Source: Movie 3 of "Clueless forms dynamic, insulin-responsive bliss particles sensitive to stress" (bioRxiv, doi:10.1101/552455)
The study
The authors live-image ovarian follicles dissected from adult female flies to study Clu, a ribonucleoprotein needed for mitochondrial function, and how Clu and mitochondria behave under different conditions. A follicle contains germ cells (nurse cells and an oocyte) surrounded by somatic follicle cells.

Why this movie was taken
It belongs to a set testing the role of microtubules, with an untreated counterpart (Movie 2). Follicles come from a clueless CA06604 (Clu-GFP) female and were incubated in colcemide, a microtubule destabilizer, in insulin-containing medium for 3 hours before filming. The single greyscale panel presumably shows TMRE, a dye that accumulates in mitochondria with high membrane potential; the frames do not name the channel. Spinning disk microscope, room temperature. Stated timing is one frame per second for 120 s; the printed clock runs 00:00 to 02:00, but the file has 91 frames, so the exact interval is uncertain. Scale bar 40 µm. No structures are labelled.

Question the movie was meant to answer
How do mitochondria behave over two minutes in follicles treated with colcemide?

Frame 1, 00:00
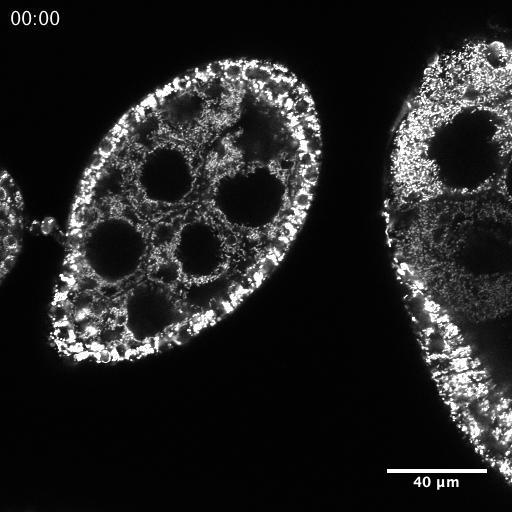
Each follicle is a cyst of interconnected germ cells wrapped in a somatic epithelium. Nurse cells make RNA, protein and mitochondria and pass them through ring canals to the oocyte. In untreated nurse cells, microtubules do more than serve as tracks: cortical dynein slides the microtubules themselves, and the resulting flow sweeps mitochondria and other cargo along in bulk [PMC8896832]. Colcemide should have removed most microtubules, so the movie asks how much mitochondrial movement remains. Clu-GFP is present in the animal but probably not shown here.

The complete follicle, probably mid-oogenesis, contains nurse cells whose large polyploid nuclei exclude the signal, and a stalk links it to a neighbouring follicle. If the dye is TMRE, mitochondria still hold membrane potential after three hours in the drug: discrete grains and short rods fill the nurse-cell cytoplasm and crowd around several nuclei, without collapsing into a few large clumps. Follicle cells shine brightest, which may reflect denser mitochondria, higher potential or easier dye access. In the larger, probably older follicle, a bright nurse cell abuts a much dimmer germ-cell region, so potential, mitochondrial density or dye loading seems to differ between them.

Microtubules are unlabelled, so their loss is assumed, and one frame cannot show whether mitochondria are moving.

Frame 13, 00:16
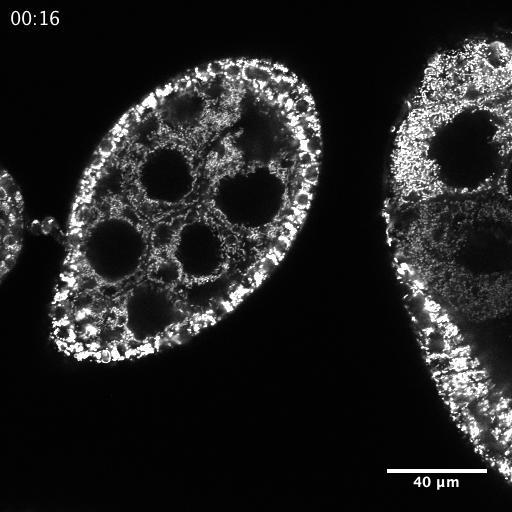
Nurse-cell mitochondria hold their neighbourhoods over these 16 seconds. The perinuclear collars, the denser patches between nuclei and the bright clusters at the follicle's narrow end all persist, while fine grains within them shift slightly. No patch of nurse-cell cytoplasm about 8 µm across moves by as much as 0.8 µm, whereas over 16 seconds in the untreated follicle filmed for comparison roughly a quarter of such patches do. Crowding alone therefore does not explain the stillness; loss of microtubule-driven movement fits, leaving jostling by diffusion and perhaps residual actin-driven motion. One follicle per condition is still a thin comparison.

If the dye is TMRE, germline potential is maintained, because nurse cells do not fade. The somatic cells are less steady. The stalk body nearer the complete follicle starts filled with diffuse signal, clears to spots by 00:08 and refills for about a second at 00:15. Diffuse filling suggests that mitochondria depolarize and spill dye into the cytoplasm, and the return to spots that they repolarize and take it back up, unless the cell is moving through focus. A flat cell over the larger follicle does something similar: it glows along its length at 00:04 and again at 00:07, then fades by about 00:12.

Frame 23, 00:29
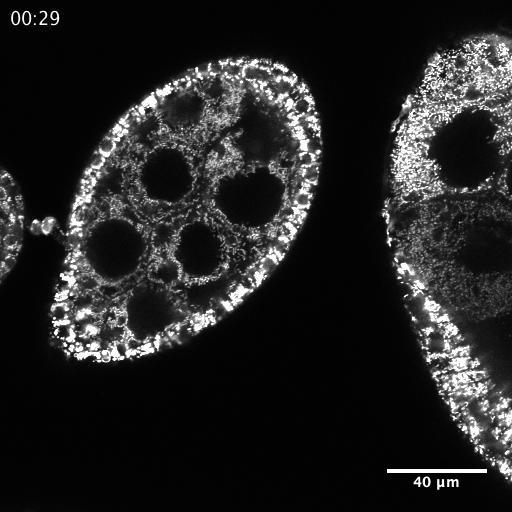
The stalk bodies now change more than the germline does. The body farther from the complete follicle fills with diffuse signal by 00:17, stays bright to about 00:25, then dims back toward spots over a residual haze; its neighbour brightens around 00:25 and remains bright at 00:29. If this is TMRE, mitochondria could be transiently depolarizing and releasing concentrated, self-quenched dye into the cytoplasm, then taking it back up. The sequence might reflect a signal passing between the two, but one pair cannot show that, and bodies shifting through focus remain possible.

The epithelium changes in the opposite sense at one place. Near the complete follicle's narrow end, a follicle cell that had only haze and sparse grains gains a bright ring of mitochondria around its nucleus from about 00:25, while adjacent cells hold still, so its mitochondria have probably regained potential.

Nurse-cell mitochondria still only jostle locally: the perinuclear collars and internuclear patches persist, with no visible streaming. Their steady brightness shows that the somatic changes are not shared across the tissue. On the larger follicle, a spindle-shaped cell in the thin outer layer brightens from about 00:28. A rounded body at that follicle's top disappears over the same seconds, so slow drift through focus could contribute there. Its bright and dim germ-cell regions stay distinct.

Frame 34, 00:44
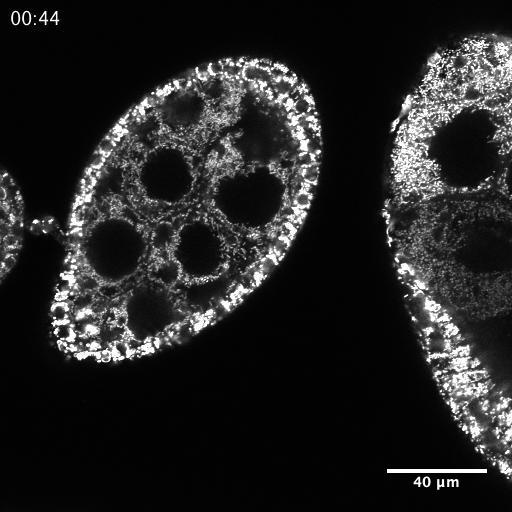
The stalk cells keep cycling, and each swing takes only a few seconds. The body farther from the complete follicle refills with diffuse signal at 00:32 while its partner dims; both are bright around 00:37-00:38, and both have cleared to spots by 00:44. If this is TMRE, the repeated recovery fits brief, reversible depolarizations in which mitochondria release quenched dye and reload it. Alternating and then coinciding phases give no fixed order, weakening my idea of a signal passing from one cell to the other. Illumination stress could contribute, and focus shifts are not excluded, although the neighbouring epithelium stays in place.

The follicular epithelium changes cell by cell too. On the upper flank of the complete follicle an intensely bright patch, steady since the start, flares slightly at 00:43 and is gone one frame later, at 00:44, leaving sparse grains. Its neighbours do not follow. A loss this abrupt and this local is hard to explain by slow focus drift; it fits the mitochondria of one follicle cell losing potential together.

Nurse-cell mitochondria remain locally confined and evenly bright, with collars intact and no streaming, so these rapid changes appear restricted to somatic cells so far.

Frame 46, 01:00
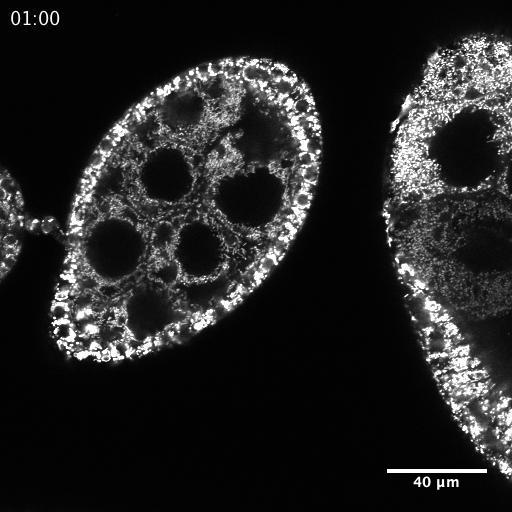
The stalk cells rest for about ten seconds, then one fires alone. Both bodies keep their signal in spots from 00:44 to 00:54; by 00:57 the one nearer the complete follicle fills with diffuse signal, which is fading but still visible at 01:00, while its partner stays spotted. If this is TMRE, that again fits a brief release of dye from depolarizing mitochondria followed by reuptake. The longer pause and solo event suggest irregular, cell-autonomous episodes rather than a shared rhythm, though a focus shift remains possible.

A patch of epithelium on the neighbouring follicle also appears to glow diffusely around 00:54 and returns to grains by 00:57, tentatively extending the flicker to another follicle.

Nurse-cell mitochondria are still confined: after a minute, the same perinuclear collars and internuclear patches remain, with only fine local jostling. Slow net transport could still escape a one-minute window, but fast, sustained streaming in this plane looks unlikely.

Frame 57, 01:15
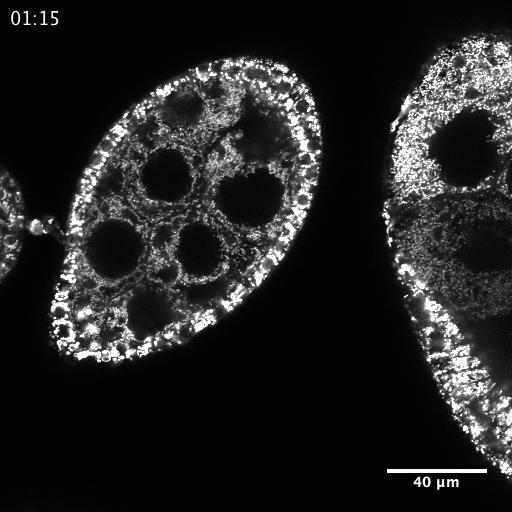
The stalk cells swap roles: the body nearer the complete follicle returns to spots by about 01:02, then its partner fills with diffuse signal at 01:07-01:11, appears dimmer near 01:12 and is bright again at 01:15. If this is TMRE, mitochondria in each cell are still releasing and reloading dye on their own irregular schedule, which means they can repolarize after repeated episodes.

The thin somatic layer over the larger follicle's bright nurse cell fires as well. A stretch along its upper edge lights up within one frame at 01:01 and fades over the next few seconds; a compact spot then flares there for a single frame at 01:09 and is nearly gone by 01:11. With the adjacent nurse cell staying in place, so fast a rise and fall is more easily explained by brief dye release from one flat cell than by tissue movement, although something crossing focus could still explain the spot.

Nurse-cell mitochondria keep their collars and patches without streaming, and the bright and dim germ-cell regions stay distinct, so the somatic episodes do not visibly spread to the germline.

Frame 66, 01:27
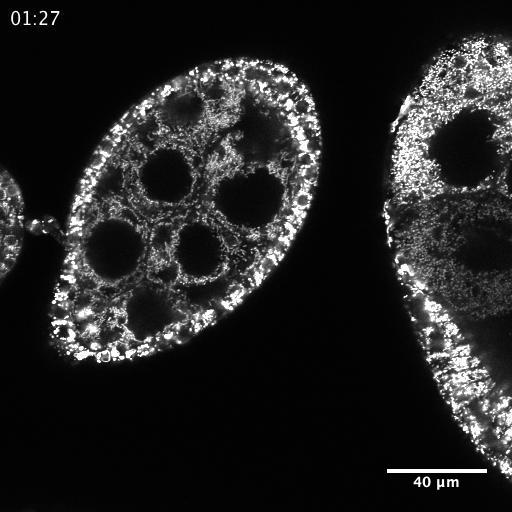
The flicker now shows more clearly in the follicular epithelium, while the stalk goes quiet. Near the narrow end of the complete follicle, one follicle cell keeps a bright ring of mitochondria until about 01:19. By 01:20 much of that ring has given way to faint haze and a few spots, and it remains dim at 01:27 while adjacent cells stay bright. If this is TMRE, its mitochondria probably lost potential abruptly and released dye, with no full recovery yet. Because its neighbours stay in place, a focus shift is less likely here than in the stalk. A smooth patch on the upper flank at 01:27 may be another such cell.

In the stalk, the body farther from the complete follicle stays bright until 01:17, fades to spots by about 01:20, and neither body refills by 01:27, consistent with irregular episodes separated by rests.

Nurse-cell mitochondria keep their collars and brightness without streaming, so the germline still does not share these losses.

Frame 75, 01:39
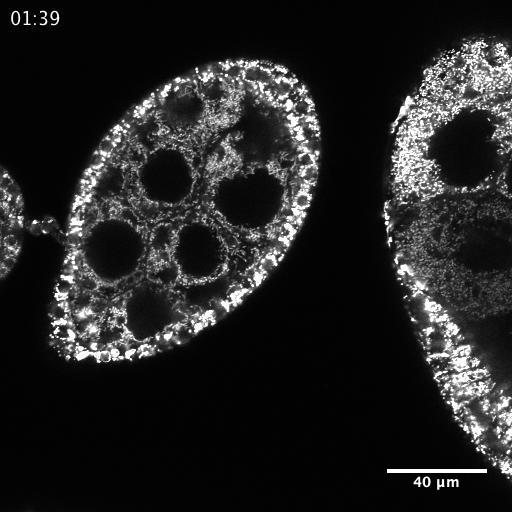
The somatic cells continue their uneven flicker while the germline holds steady. The smooth patch I noted on the upper flank of the complete follicle gives way to grains by about 01:31. If this is TMRE, that follicle cell's mitochondria probably took the dye back up, so the loss was brief. Recovery is not uniform: at the narrow end, the cell that lost its bright ring flashes for one frame at 01:36 and falls straight back to haze and sparse spots between brightly grained neighbours, as if a partial repolarization failed to hold. The neighbouring follicle's epithelium also flickers, but a small focus shift could explain that.

In the stalk, the body farther from the complete follicle refills weakly for a frame or two at 01:32 and is back to spots by about 01:36, while its partner stays quiet. This is a smaller and shorter episode than its earlier refills, perhaps a partial dye release.

Nurse-cell mitochondria keep the same collars and internuclear patches, with no streaming. Their confinement has now lasted about 100 seconds, far longer than the seconds over which patches visibly rearrange in the untreated follicle, so loss of microtubule-driven movement is the likelier explanation.

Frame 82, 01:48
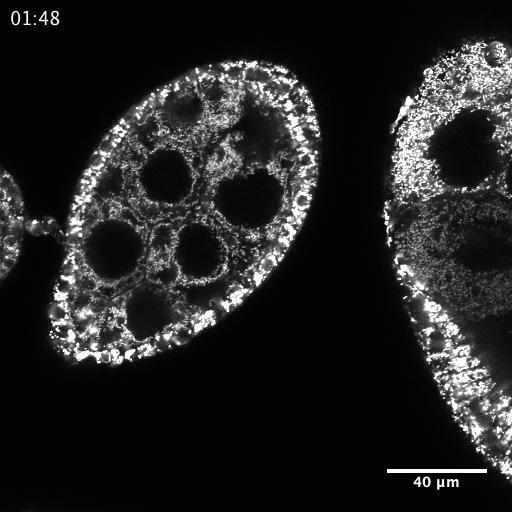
The somatic cells keep releasing and reloading dye one at a time. In the stalk, the body nearer the complete follicle brightens sharply at 01:41 and by 01:44 is back to spots over a faint haze, while its partner gains only a low haze. If this is TMRE, the nearer cell's mitochondria probably lost and regained potential within a few seconds. The partner's haze persists at 01:48, which may mean that reuptake there is incomplete.

At the complete follicle's narrow end, the cell that lost its ring at 01:20 still lacks it. By 01:48 it shows smooth, rounded haze with a few grains gathered on its inner side, between neighbours that stay brightly grained, so its mitochondria have regained little potential in nearly half a minute. Somatic episodes thus range from seconds to tens of seconds. A rounded body at the top of the larger follicle also becomes more distinct by 01:48, but it was there at the start and has probably come back into focus.

Nurse-cell mitochondria hold the same perinuclear collars and brightness without streaming, so neither transport nor potential visibly changes in the germline.

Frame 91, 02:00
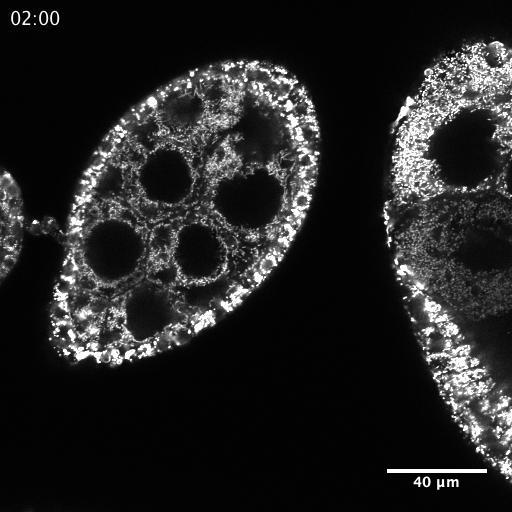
Somatic cells keep releasing and reloading dye to the end. The stalk cell farther from the complete follicle fills with diffuse signal at 01:49 and is back near spots by about 01:53. On the complete follicle's upper flank, haze around 01:52-01:55 is followed at 01:56 by a compact bright cluster that persists. It sits where a bright patch vanished at 00:44, so if this is TMRE, mitochondria there probably reconcentrated dye after some 70 seconds at low potential. At the narrow end, the cell that lost its ring at 01:20 never rebuilds it, and the cell beside it turns hazy from 01:49. The neighbouring follicle's edge newly glows at 02:00. Scattered episodes of very different length fit cell-autonomous depolarization. The untreated follicle's epithelium flickers at least as strongly, so colcemide is not needed for it; illumination or culture stress may promote it.

Nurse-cell mitochondria finish with the collars and internuclear patches they began with, still bright and without streaming. Over two minutes they stayed polarized but locally confined, whereas untreated nurse-cell mitochondria, also crowded around nuclei, rearranged within seconds. That supports loss of microtubule-driven movement as the main reason, with one follicle per condition as the limit.

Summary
In the follicle, nurse cells supply the oocyte with cytoplasm and mitochondria through ring canals, and a somatic epithelium encloses the cyst. Dynein and microtubules normally keep nurse-cell mitochondria moving, partly as bulk flow driven by sliding microtubules [PMC8896832]; colcemide should have removed most of these microtubules. From 00:00 to 02:00, nurse-cell mitochondria jostled locally while their perinuclear collars and internuclear patches persisted, with no visible streaming. If the dye is TMRE, their steady brightness (within about 4%) means they kept membrane potential.

Somatic cells were less stable. Stalk cells alternated between spotted and diffuse signal, filling around 00:00-00:07, 00:15, 00:17-00:30, 00:32, 00:37, 00:56, 01:07-01:19, 01:32, 01:41 and 01:49. Single follicle cells changed abruptly: one near the narrow end gained a bright ring from 00:25 and lost it at 01:20, and one on the upper flank lost its bright patch at 00:44 and regained it at 01:56. Flat cells over the larger follicle flashed at 00:04-00:07 and 01:01. These episodes fit irregular depolarizations with dye release and reuptake, lasting seconds to more than a minute. A rounded body atop the larger follicle left and re-entered view, so slow focus drift also occurs.

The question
In these follicles, germline mitochondria remain dispersed and locally confined, without directed files or streams. Over 16 seconds no patch of nurse-cell cytoplasm about 8 µm across moved by 0.8 µm, whereas about a quarter did in the untreated follicle (Movie 2), where fine mitochondrial patterns lost about half their resemblance in 48 seconds and treated ones only about 15%. The residual jostling probably reflects diffusion and perhaps actin-driven motion.

With that comparison the movie largely answers the question: mitochondrial movement nearly stops with colcemide. Crowding alone is an unlikely cause, because untreated mitochondria also crowd around nuclei yet move. Limits remain: one follicle per condition, unlabelled microtubules, a single plane, and no way to follow individual mitochondria or Clu-GFP.

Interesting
First, somatic cells flicker singly while nurse cells stay steady (stalk at 00:29, narrow end at 01:20). The untreated epithelium flickers at least as strongly, so colcemide is not required. In cultured muscle cells, illuminating a related dye itself triggers reversible depolarization with dye efflux and reuptake [PMC4244163], and the same may happen here. I am fairly confident that the change is real, less so of its cause. Lower illumination, a non-quenching dose with a potential-independent marker and a calcium reporter would test it.

Second, the larger follicle's bright nurse cell meets a dim germ-cell region, about a third as bright, at a sharp, lasting boundary. Despite ring-canal connections, potential or mitochondrial density may differ between germ cells. The contrast is clear, its meaning uncertain; depth or dye access could explain it. Z-stacks with a mitochondrial-mass marker would separate these.

Third, perinuclear collars persist after three hours in drug, suggesting anchoring by actin, ER or surviving microtubules, or simply that nothing moves mitochondria away. My confidence is low. Labelled tubulin, photoactivated mitochondria and actin disruption would distinguish these.

